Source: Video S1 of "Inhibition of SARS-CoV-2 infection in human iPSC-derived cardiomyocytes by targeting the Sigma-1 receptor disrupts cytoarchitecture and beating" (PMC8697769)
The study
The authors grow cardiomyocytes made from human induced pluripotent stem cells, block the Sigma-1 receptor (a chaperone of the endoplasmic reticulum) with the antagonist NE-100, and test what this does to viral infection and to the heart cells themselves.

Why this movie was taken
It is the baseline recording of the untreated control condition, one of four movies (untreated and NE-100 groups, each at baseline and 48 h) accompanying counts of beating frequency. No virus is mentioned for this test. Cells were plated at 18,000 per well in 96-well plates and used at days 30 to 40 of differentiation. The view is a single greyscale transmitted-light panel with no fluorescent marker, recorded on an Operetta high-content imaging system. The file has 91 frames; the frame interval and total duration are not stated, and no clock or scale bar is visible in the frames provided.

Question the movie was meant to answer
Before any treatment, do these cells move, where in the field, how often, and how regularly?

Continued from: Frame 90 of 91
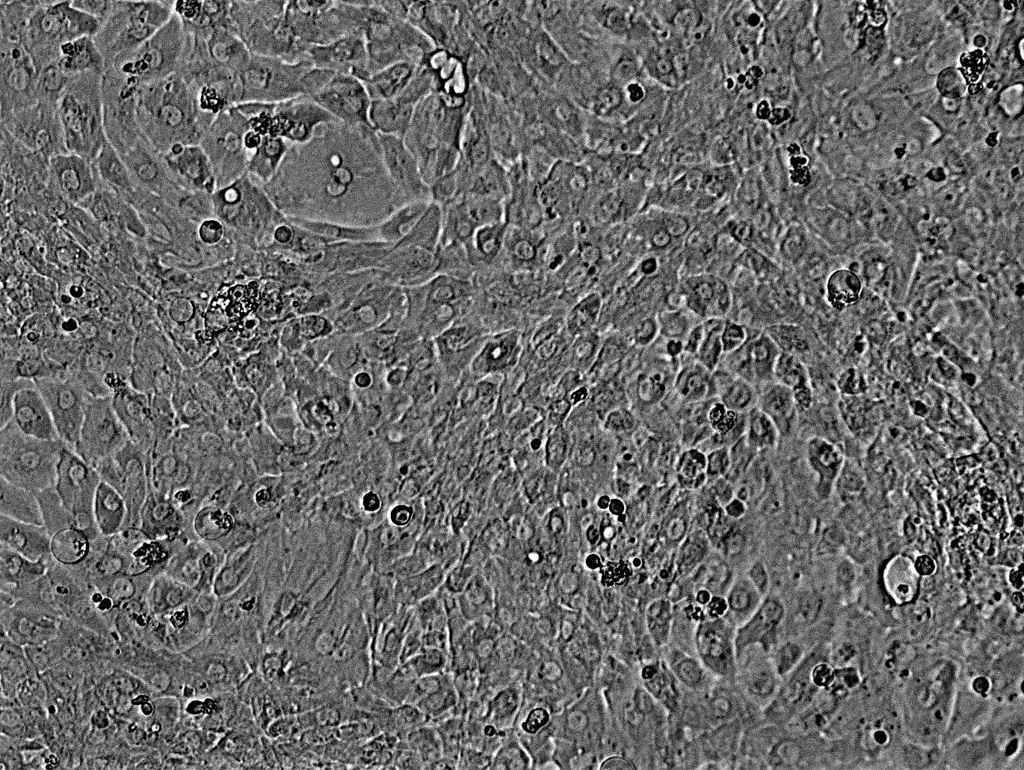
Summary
This confluent, mixed sheet contains cardiomyocytes that contract together and relax to the same arrangement. In such cells, calcium entry and sarcoplasmic-reticulum release drive transients and reuptake ends them (PMC3069979). Calcium drives myofilament shortening, and gap junctions can synchronise neighbours. None of these molecular steps is visible here.

Full contractions, each filling one frame, occur at frames 15, 18 and 21, every third frame from 32 to 44, at 55, and every third frame from 60 to 90; a half-sized one falls at 57. The stretches between are not silent. Faint movements appear at 2, 5, 7, 10, 12, 24, 27, 29, 47, 50 and 52, most of them closely matching the full-beat pattern, so the sheet probably beats throughout and many exposures miss the peak. The crowded patch is drawn together around the teardrop-shaped cell by up to about a tenth of a cell width, and tissue above it is stretched, so contraction is more than a focus change. Nuclei, contacts and attached dead cells return to their places, with only slight drift, so beating causes no visible detachment.

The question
The movie answers this partly. The cells move: relaxed frame 89 against contracted frame 90 shows it best. Movement is largest in the crowded region above the teardrop-shaped cell, and clear in the broad, smooth cell and along the edges, while the large polygonal cell changes little. About 32 events can be counted to frame 90, 20 of them full-sized, always two or three frames apart and 2.8 on average. Regularity is fair: about 2.9 frames per event from 12 to 55, a probable early beat near 57, then a steady three frames to the end. The opening frames are closer to 2.5, from faint events only. Because contraction is as brief as one frame, beats between exposures may be missed, so even this count is a minimum. Without the frame interval, beats per minute cannot be given.

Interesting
First, the apparent pauses are probably a sampling effect. Each run of full beats ends in faint, late-relaxation-like movements, and the next begins with an uneven, early-contraction-like one, as expected when exposures slide through a continuous rhythm slightly shorter than three frames. Two companion recordings, the untreated wells at 48 h and the NE-100 group at baseline, show similar runs and gaps. The event at 57 does not fit a constant rhythm and suggests one early beat. Confidence is fairly high for continuous beating and moderate for the early beat. Faster imaging or electrodes would decide.

Second, the broad, smooth cell gains oblique streaks with each full beat examined and loses them at rest. They run more along than across the pull, which favours tensed fibres in a thin cardiomyocyte, but a non-muscle cell deformed by neighbours remains possible. Confidence is high for the change and low for identity. Calcium imaging followed by troponin and vimentin staining would separate these.

Third, regions contract in the same frame but not at the same instant. At 12, 29, 52 and 57 the tissue around the granular clump on the far side is well advanced, the crowded patch has barely started, and debris near the upper edge moves the opposite way first. Regions may activate or develop force at different speeds; in similar sheets contraction need not follow the order of electrical spread (PMC7511828). If the rate is aliased, these frames could instead show uneven late relaxation. Confidence is high for the stagger and low for mechanism. Fast voltage mapping with motion tracking, connexin-43 staining and a gap-junction blocker would test it.

